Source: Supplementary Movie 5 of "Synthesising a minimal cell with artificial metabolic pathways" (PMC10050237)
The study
The authors build cell-like giant unilamellar vesicles (GUVs; no living cells) and couple them to an enzyme cascade. Glucose oxidase makes H2O2 from D-glucose, and horseradish peroxidase uses it to polymerise aniline into polyaniline (PANI-ES) on the membrane. They study how this affects the vesicles.

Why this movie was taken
It is an additional example of the experiment in Supplementary Movie 3. The GUV membrane is AOT plus cholesterol (9/1). The vesicle holds 100 mM sucrose and sits in 100 mM fructose with aniline, both enzymes and AOT, at pH 4.3 and about 25 °C. A micropipette supplies D-glucose with AOT micelles and mixed SDBS + cholesterol micelles; in this movie the injection is continuous. Single panel, phase contrast, greyscale, no fluorescent marker. The printed clock gives seconds since injection began (0 to 47 s in the first and last usable frames). Scale bar 10 µm. White arrows in some frames were added by the authors.

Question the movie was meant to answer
What, if anything, happens to the targeted vesicle during continuous supply, and when?

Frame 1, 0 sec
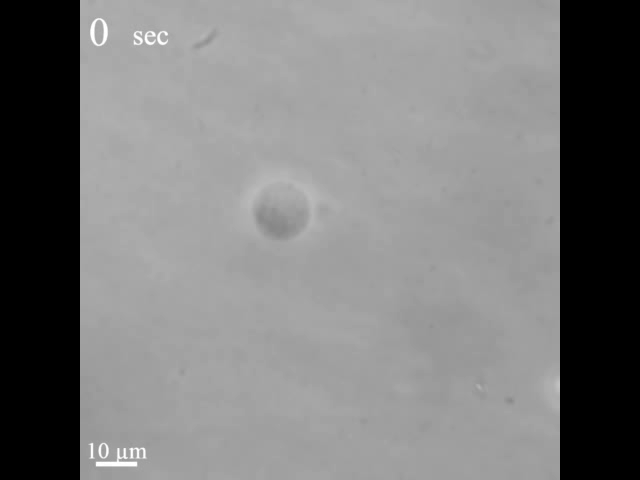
The system is a synthetic cell mimic: a giant vesicle bounded by an AOT-cholesterol bilayer, with no living machinery inside. Its "metabolism" runs from the outside medium. Glucose oxidase there should sit idle, because the free enzyme does not act on fructose (PMC8144553), until the pipette delivers D-glucose. It then makes H2O2, which peroxidase uses to oxidise aniline. At pH 4.3 the aniline is largely protonated, and AOT's negatively charged sulfonate heads template its polymerisation into PANI-ES on the membrane. In related work on such vesicles, added AOT micelles make the bilayer grow, and adding cholesterol lets them reproduce instead of only growing (PMC9224789); here SDBS micelles resupply that cholesterol. Two rates then compete. If area grows faster than enclosed volume, the vesicle gains spare membrane and can leave the spherical shape, possibly to constrict and divide. Volume can also rise: the authors call the sucrose-inside, fructose-outside design volume inflation, presumably because fructose enters faster than sucrose leaves and water follows.

At the start of injection the vesicle is a single, nearly perfect sphere about 14 µm across, so it has little visible excess area to deform with. Its interior is darker than the surroundings, with a bright phase halo, as expected when the membrane still holds optically denser sucrose against fructose. No neck or bud is resolved; the faint spot beside it is too indistinct to identify. PANI-ES cannot be judged from this contrast.

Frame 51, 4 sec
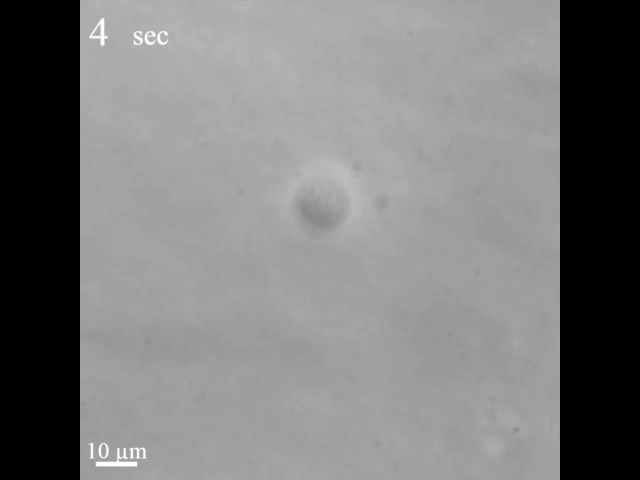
The vesicle has not visibly responded to the first four seconds of feeding. It remains a single sphere, still about 13-14 µm across, with no elongation, neck or bud, so any added membrane is too little to show as spare area. This is plausible for a lag: D-glucose has to reach the vesicle, H2O2 and then PANI-ES have to build up, and AOT has to enter the bilayer before area can outpace volume. None of these steps is visible in phase contrast. The interior is still darker than the medium, so there is no sign of gross sucrose leakage; its softer edge fits a change of focus as the vesicle moves.

The vesicle has been carried about 10 µm, while other particles move by different amounts and in different directions, which suggests uneven flow, probably from the pipette. The small spot beside it has moved away, its gap widening from roughly 3 to 7 µm with no tether resolved, so it is probably a separate particle or small vesicle and not a growing bud.

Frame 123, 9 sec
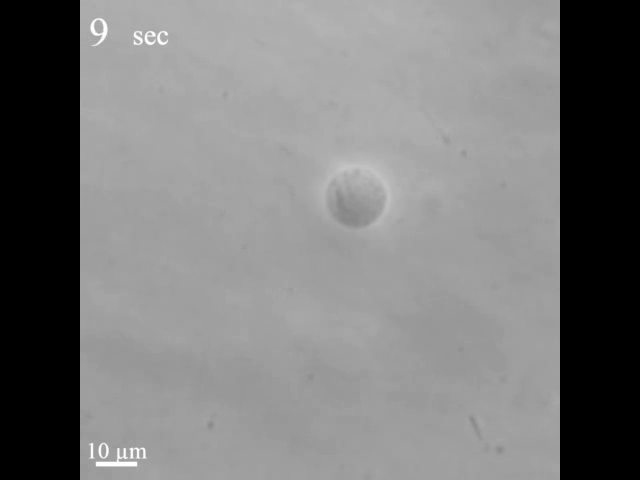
The vesicle is still in its lag: after nine seconds of feeding it remains a single closed sphere with no elongation, neck or bud. Its diameter stays near 15 µm once the rim is sharp, so the slight apparent gain since 4 s reflects refocusing, not growth. The round outline is informative, because at fixed volume only about one percent of extra area could make it visibly oval. Either little AOT has entered the bilayer, or the spare area is hidden in fluctuations, distortion along the viewing axis or matching volume gain.

The interior stays darker than the medium and the halo persists, so the membrane still holds its sucrose. The sharper view shows mottling and a dark streak within the outline, possibly enclosed or surface-bound material; nothing identifies them as PANI-ES. The neighbouring small body keeps drifting away and is now out of focus, further supporting a separate object.

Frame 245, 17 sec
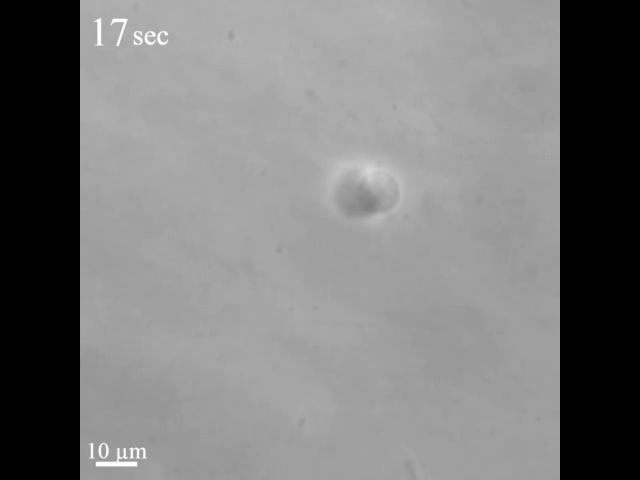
The vesicle has left its lag and is changing shape: membrane area now probably exceeds what a sphere of its volume needs, and the surplus has gone into a two-lobed form. The outline first narrows while still round, from about 15 to 12.5 µm by 12 s. A paler lobe then emerges at one side from 13 s, and by 17 s it has its own rim and a notch where it meets the darker body. The early narrowing may therefore be elongation along the viewing axis, with the lobe later tilting into view; it fades at 14 s and returns, as tilt or focus would cause.

Treated as spheres of roughly 12 and 11 µm, the lobes together hold about the original volume but need about 20% more area. That fits AOT uptake outpacing volume gain, though water loss could contribute. No other vesicle is seen arriving, which argues against adhesion. The lobe's paleness could reflect focus or overlap, so it does not establish sucrose loss. The lobes remain in contact; whether an open neck joins them is unresolved, so this is not yet division.

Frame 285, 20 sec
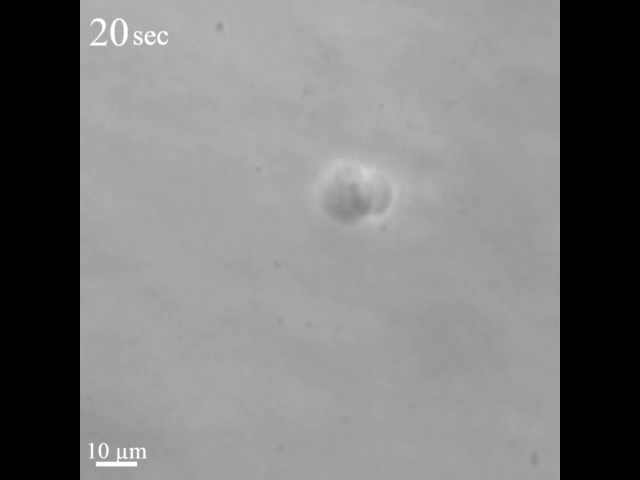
The vesicle keeps its body and side lobe without visibly advancing toward separation, and the lobes now look stacked at different depths. When the darker body sharpens at 18-19 s, the other lobe fades to a faint crescent. When that lobe regains a crisp rim at 20 s, the body blurs. The fading is therefore probably a change of focus or tilt, not a lobe being reabsorbed and pushed out again. At 20 s a small, paler rounded region also becomes faintly visible over the body, beside the bright notch; it may be a third lobe coming into view or an uneven part of the defocused body.

The side lobe is still about 10-11 µm across and the body about 12 µm when sharp, so neither shows clear growth; the body's larger look at 20 s fits defocus. Any AOT added to them in these three seconds is too little to measure. Their centres appear only about 6 µm apart, which allows either a narrow neck seen at a steep tilt or a wide opening. They drift a few micrometres together, as joined or adhering lobes would. The lobe looks greyer than at 17 s, which weakens any case for sucrose loss.

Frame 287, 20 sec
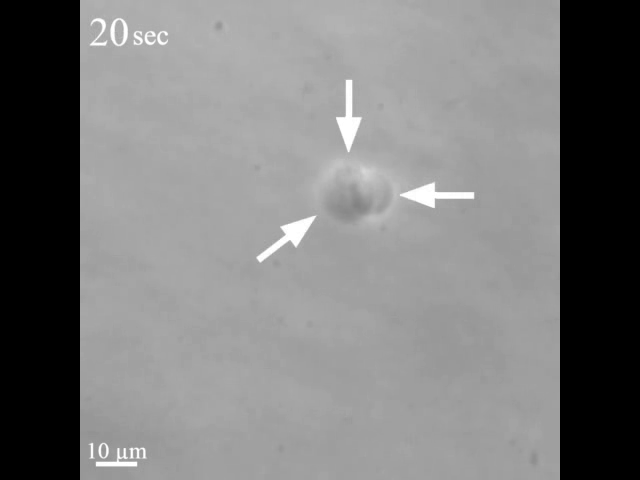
The vesicle has not visibly changed, and with the clock still at 20 s almost no time has passed; the lobes keep their size, contact and position. What is new is the authors' marking. Their three arrows point at the darker body, the side lobe, and the small paler rounded region over the body. Their supplement says the vesicle completes two successive growth and division cycles at about 20 s, so they read these as three daughter vesicles: one division into two, then one of those into two more.

The frames alone support less than that. The third compartment is weakly resolved, perhaps 6-7 µm across, and could instead be an out-of-focus part of the body. If it is real, a sphere of that size would bring the total to about the original volume or slightly above while raising the area needed to roughly 40% above the starting sphere. Surplus membrane would then be partitioned into several compartments, probably through fast AOT uptake. All remain in contact or overlap, and no neck, gap or separation is resolved, so they could be sealed daughters still adhering or lobes still joined.

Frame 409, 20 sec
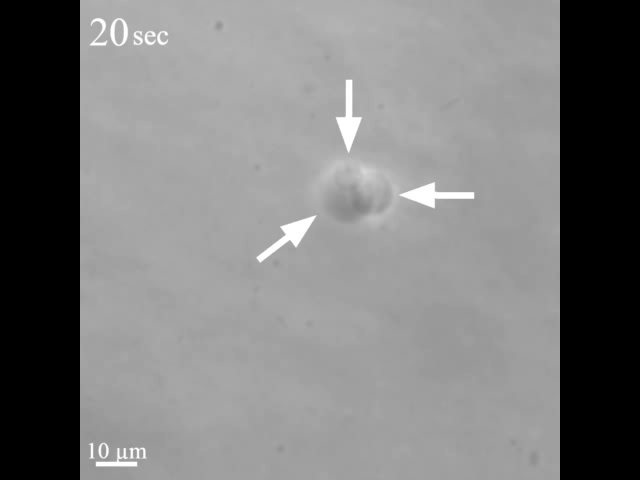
The vesicle shows no new behaviour because this is the same instant held on screen: the clock stays at 20 s, and even the loose particles, which drifted earlier, keep their places. The unchanged contacts and sizes therefore do not show that the vesicle has stalled or become stable.

The still does give a slightly clearer view of the third compartment. A paler, rounded body about 6-7 µm across, with a faint curved border, sits on the darker body beside the bright notch. This modestly strengthens the authors' three-daughter reading, though the gain in clarity comes from the video rendering and not from a bud forming. It could be a small lobe lying over the larger one, but whether open necks still connect the compartments, or they have already sealed and merely adhere, cannot be told here.

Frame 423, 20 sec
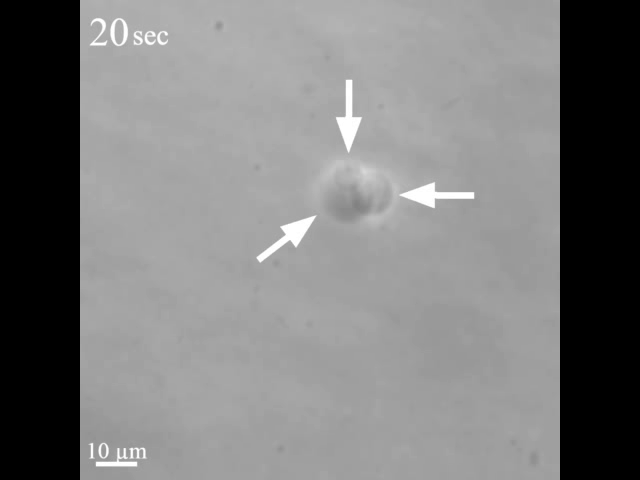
The vesicle again shows no new behaviour: the clock still reads 20 s and neither the compartments nor the loose particles move, so this is the same held instant. It says nothing about whether the shape is stable or whether AOT uptake continues.

The still does offer one clue to how the compartments are arranged. The darkest patch lies where the body and side lobe overlap. If both still hold sucrose, light crossing the two in series would be delayed more there, so the patch fits lobes stacked partly along the viewing axis, each retaining its contents. It could instead be the dark material seen inside the outline at 9 s, or the edge of a membrane seen obliquely, so the clue is weak. It also cannot show whether an open neck connects the lobes; separation or relative movement once the clock resumes would be more telling.

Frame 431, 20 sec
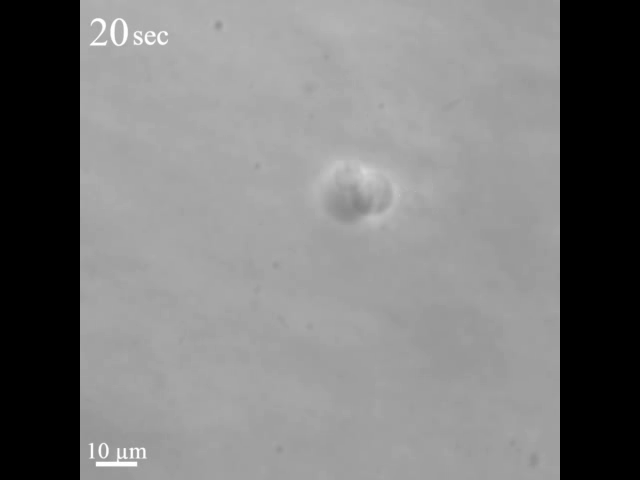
The vesicle shows no measurable change: the clock still reads 20 s, the compartments keep their sizes and contacts, and nearby particles have shifted by no more than a fraction of a micrometre. The movie is therefore still at, or only just leaving, the held instant, and this says nothing about whether AOT uptake has slowed or the shape has settled.

With the authors' arrows gone, the vesicle's outline can be judged without their prompting. The darker body and side lobe remain clear, and the paler rounded area on the body beside the bright notch is still there, though its border is faint. Three compartments remain plausible, but only two are well resolved. No gap or neck can be seen between any of them, so the vesicle is deformed and probably partitioned, but not shown to have divided. If the compartments have sealed off, they could later move apart independently; if open necks still join them, they should stay tethered or could merge back.

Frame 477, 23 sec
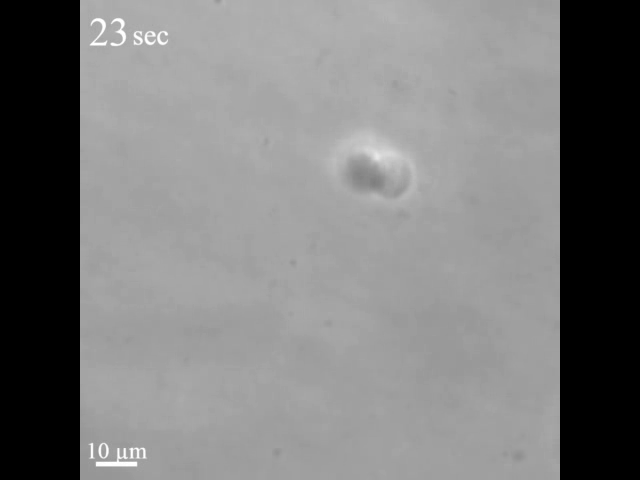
The vesicle stays deformed and partitioned with no visible separation: with the clock running again, body and side lobe travel about 6-7 µm together and remain in contact. That shared drift, while loose particles move in differing directions, shows they are held together, but a membrane neck or simple adhesion would both do this.

The assembly is probably turning or shifting in depth. The side lobe gains a sharper rim as more of it comes into view, while the body blurs: its upper part dissolves into a broad pale halo and only a dark part about 9-10 µm across stands out. A body holding its sucrose would not lose half its volume in a second or two without the surroundings changing, so this is defocus and not shrinkage, and the width of the waist cannot be measured. The paler third region fades gradually from 22 s and is gone by 23 s. It may have passed out of focus or behind the body; reabsorption through an open neck is possible but not shown. The dark interior argues against gross sucrose loss, and further AOT uptake cannot be measured.

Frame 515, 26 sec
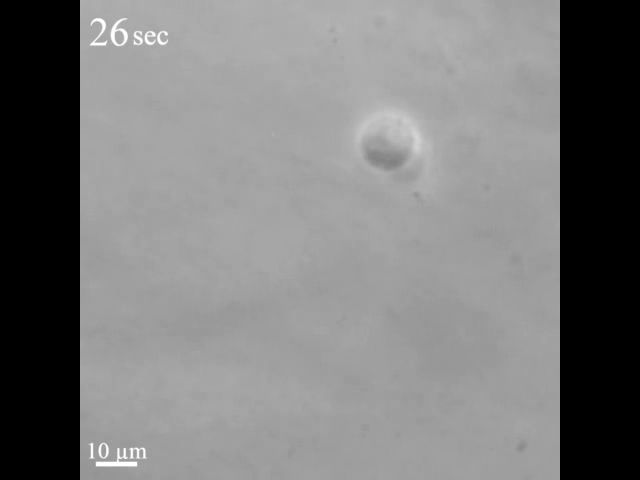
The vesicle still carries its side lobe and no separation is visible. The body looks like a clean sphere at 26 s mainly because it has come back into focus while the lobe has gone out. Around 25 s the body's rim sharpens at about 13 µm, and the lobe dims to a faint crescent still touching it. Full reabsorption would erase that crescent and should enlarge the body toward its original 14-15 µm; neither is seen.

The body now shows a pale half and a dark half within one round outline. The pale half could be the third compartment lying over or under it, or uneven phase contrast in a large, slightly defocused sphere; the dark half could include smaller compartments lying behind its edge. Three compartments therefore remain possible. The persistent dark half argues against gross sucrose loss. With no neck resolved, the lobes may be tethered or merely adhering, and further AOT uptake cannot be judged.

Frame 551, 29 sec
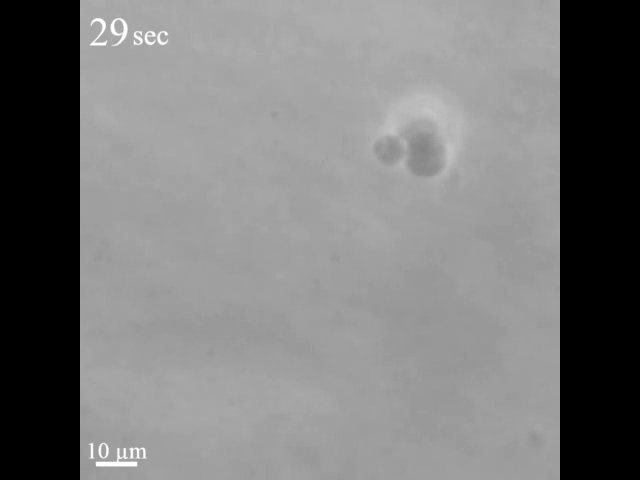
The vesicle is now clearly partitioned into three compartments, and the smallest begins to part from one of its neighbours. A distinct round compartment about 7 µm across sits beside two larger, overlapping lobes. It comes into view within half a second as the 13 µm body blurs, so refocusing or turning probably revealed it; its size fits the third compartment suspected at 20 s, which argues that this was not reabsorbed.

From 27 to 28 s the centres of the small compartment and the nearer large lobe, about 10 µm across, move from about 8 to 9.5 µm apart, and a thin bright line opens between their outlines. Touching spheres of these sizes would sit about 8.5 µm apart, so any connection between them is now at most a thin, unresolved tether. The small compartment still meets the largest lobe in projection at 29 s, and all three drift together, so it is not yet shown to be free.

Spheres of roughly 13, 10 and 7 µm would hold slightly more than the original volume but need about 50% more area, consistent with rapid AOT uptake and some osmotic volume gain. All three stay dark, as expected if each retains sucrose.

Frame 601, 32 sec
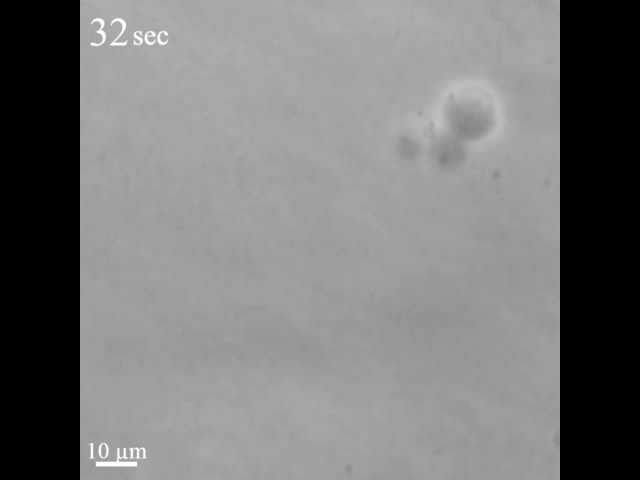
The smallest compartment has now separated visibly from both larger ones, the first clear sign of division. From about 30 s it lies well clear of the largest lobe, their centres reaching about 16-17 µm apart where touching spheres would sit about 10 µm apart. It also keeps 9.5-10 µm from the middle one, leaving a pale gap of about 1 µm. It still travels with the group, so an unresolved tether may hold it, but no open neck can join them.

The two larger lobes stay together. The largest, about 12-13 µm across, slides out from its overlap with the middle lobe, and their apparent centre distance reaches about 10 µm by late 30 s, then holds there. That is close to the spacing of touching spheres, so this is probably rotation about a persistent contact, not fission; a narrow neck or adhesion remains possible.

A tiny dark body first shows at 29 s as a bump where the smallest and largest lobes met, then sits free in the cleft. It is probably a small satellite bud, perhaps a remnant of the connection between them, though its formation is not resolved. The smaller lobes' fading as the largest sharpens fits different depths, not sucrose loss.

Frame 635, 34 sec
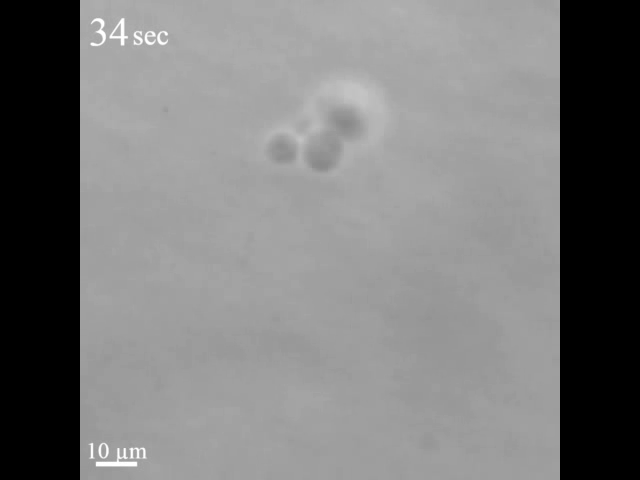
The vesicle keeps its three-compartment form, and the two smaller compartments now look like complete, closed spheres rather than bulges on a wider body. Brought into focus, they show round outlines about 7-8 and 10 µm across, both darker than the medium. This supports the view that their fading at 32 s was defocus and that each still retains sucrose. The largest lobe now blurs in turn, so its apparent shrinkage is not volume loss.

A pale gap of about 1 µm persists between the two smaller spheres, with their centres steady near 10 µm apart. They may be sealed off and held by an unresolved tether or weak adhesion, or already separate but not dispersing; the phase halo could hide a thin neck. The largest lobe still meets or overlaps the middle one. Neither growth nor further separation is measurable.

The group's sudden 30 µm jump is shared by loose particles, so it is probably a stage adjustment and no test of attachment.

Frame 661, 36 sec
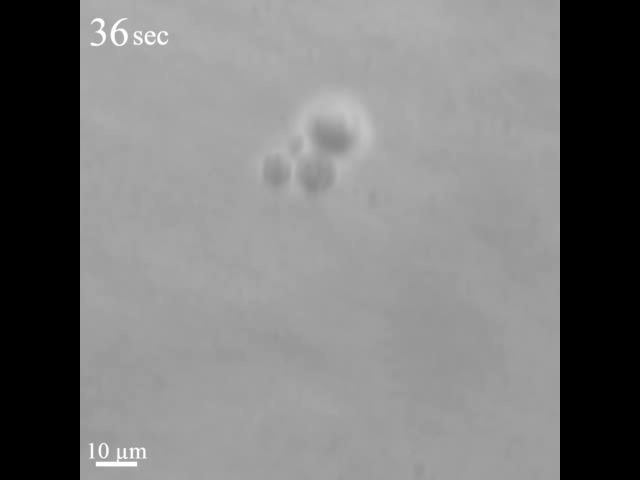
The vesicle's partitioned state holds, and the group now clearly includes a fourth, smaller compartment. The tiny dark body in the cleft sharpens by 35 s into a discrete, slightly irregular object about 3.5-4 µm across. It keeps roughly 8 µm from the centres of both the smallest lobe and the middle one, which leaves it about 1.5-3 µm clear of their surfaces, so it does not touch either and is held, if at all, by an unresolved tether. Because it arose at the former junction between the smallest and largest lobes, it is probably a small daughter; a captured vesicle remains possible. If it came from the parent, it would hold only about 2% of the original volume but take 6-7% of the original membrane area, so small buds use up excess membrane with little enclosed content.

The two sharper spheres stay about 7 and 10 µm across, with the pale gap unchanged, so neither growth nor further separation is measurable. All stay dark, arguing against sucrose loss. Nearby specks drift almost equally, so their shared movement does not prove attachment. The blur at 36 s reflects focus or motion.

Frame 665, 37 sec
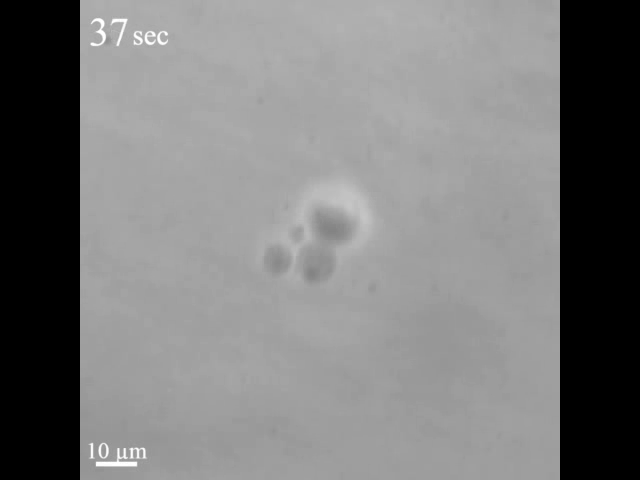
The four compartments persist as separate, closed-looking spheres, with no measurable growth, fusion or further separation in this roughly one-second interval. Back in focus, the smaller three keep diameters of about 7, 10 and 3.5-4 µm and their relative positions. The whole group moves about 22 µm, but a loose speck moves equally, so this is probably another stage adjustment and no test of attachment.

The pale gap between the 7 and 10 µm spheres has stayed near 1 µm since it opened. Thermal motion would move free spheres this size apart or together by only about a micrometre in that time, so a tether is not required, though a hidden one remains possible. The largest compartment still meets or overlaps the middle one.

The middle sphere also keeps a dark spot about 2-3 µm across near its edge, present since about 32 s, so it is a lasting feature and not a flicker of focus. It could be enclosed material, a small inner vesicle or a surface deposit; nothing identifies it as PANI-ES. The dark interiors still argue against gross sucrose loss.

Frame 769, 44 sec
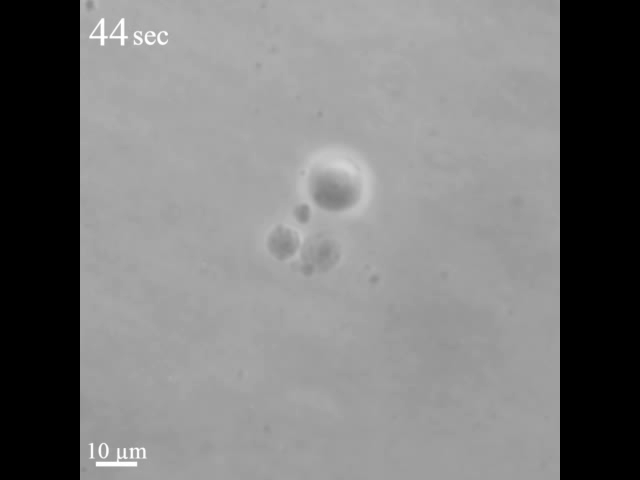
The last two large daughters now part as well: the largest compartment pulls away from the middle one, opening a pale gap of about 5 µm. Their projected centres, 11-12 µm apart at 37 s, spread to about 16 µm by 40 s and 17 µm by 43 s, then barely change. Touching spheres of 13 and 9.5-10 µm cannot lie that far apart however they turn, so rotation is ruled out, though an unresolved tether could remain. What pulled them apart is not shown; flow differing with depth is one guess.

The smaller daughters also begin to shed membrane. At 37-38 s a thin, finger-like body about 1-1.5 µm wide appears in the cleft along the middle sphere, thickens at its tip by 39 s, and by 43 s a round body of about 3 µm rests there, so it is probably a bud forming in place. Over the same seconds the smallest sphere, smooth before, becomes bumpy and slightly angular. It measures 7.5-8 µm at 44 s against about 7 µm before, which could be slight growth or only its rougher, refocused rim.

The middle and smallest spheres stay about 9.5 µm centre to centre, and the 4 µm body lies between the smallest and largest. The smaller spheres' fading into rings at 40-42 s is defocus; their return argues against rupture.

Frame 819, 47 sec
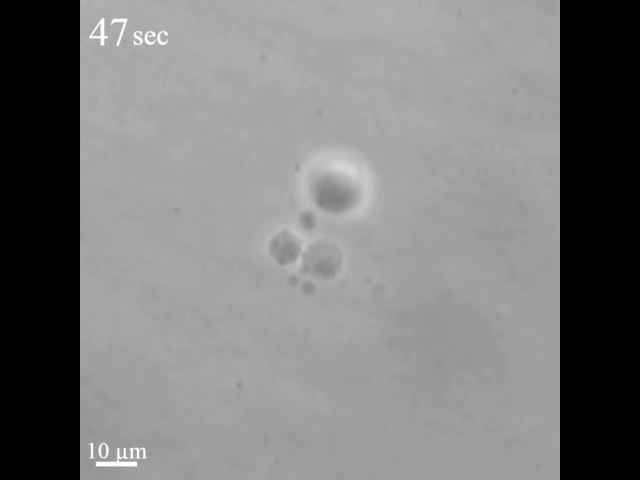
The divided vesicle ends as a loose cluster of closed daughters, neither fusing nor dispersing far, while the smallest ones are still being released. The largest and middle spheres stay parted, their centres 17-18 µm apart, and the middle one regains a complete rim near 9.5-10 µm. Intact outlines that remain darker than the medium argue against rupture, although mottling prevents a firm judgement of sucrose content.

The 3 µm body moves off the middle sphere's edge from 45 s, widening from about 5 to 7.5-8 µm from its centre, which takes it clear of the surface. A roughly 2 µm body emerges beside it from the same cleft at 45 s, and another dark spot follows at the middle sphere's edge. Loose specks on that side drift the same way but less far, while one near the largest sphere drifts oppositely, so flow may help carry the bodies but does not explain them; budding from the daughters is more likely, though no neck is resolved. The 4 µm body keeps its place.

Shape change thus began around 13 s, the smallest large daughter was clear of the others by about 30 s, and the last two parted by 40 s. The timing fits AOT uptake outpacing volume gain, but this movie has no control to show that PANI-ES caused it.

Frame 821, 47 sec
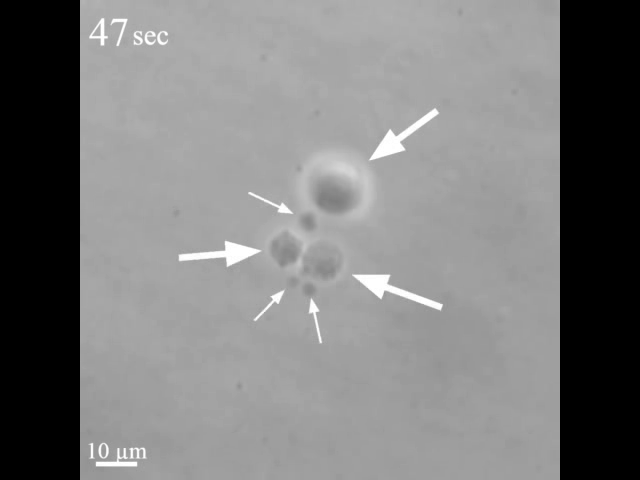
The divided vesicle shows no new behaviour: the clock still reads 47 s and the daughters keep their sizes and spacing, so this is a held instant and says nothing about stability. What is new is the authors' marking. Large arrows pick out the three main compartments and small arrows the bodies about 4, 3 and 2 µm across. Their supplement says that relatively smaller vesicles were produced by about 47 s, so they read all six as products of the parent. That agrees with where the small bodies first appeared, in the clefts between daughters, although their necks were never resolved and passing particles are not fully excluded.

If the authors are right, the three small bodies hold only about 3% of the original volume but use about 13% of its membrane area, fitting surplus AOT membrane being shed with little content. The smallest main daughter, now 7.5-8 µm across, looks slightly angular with dark spots along its rim. These could be further small buds, attached vesicles or deposits; nothing identifies them as PANI-ES.

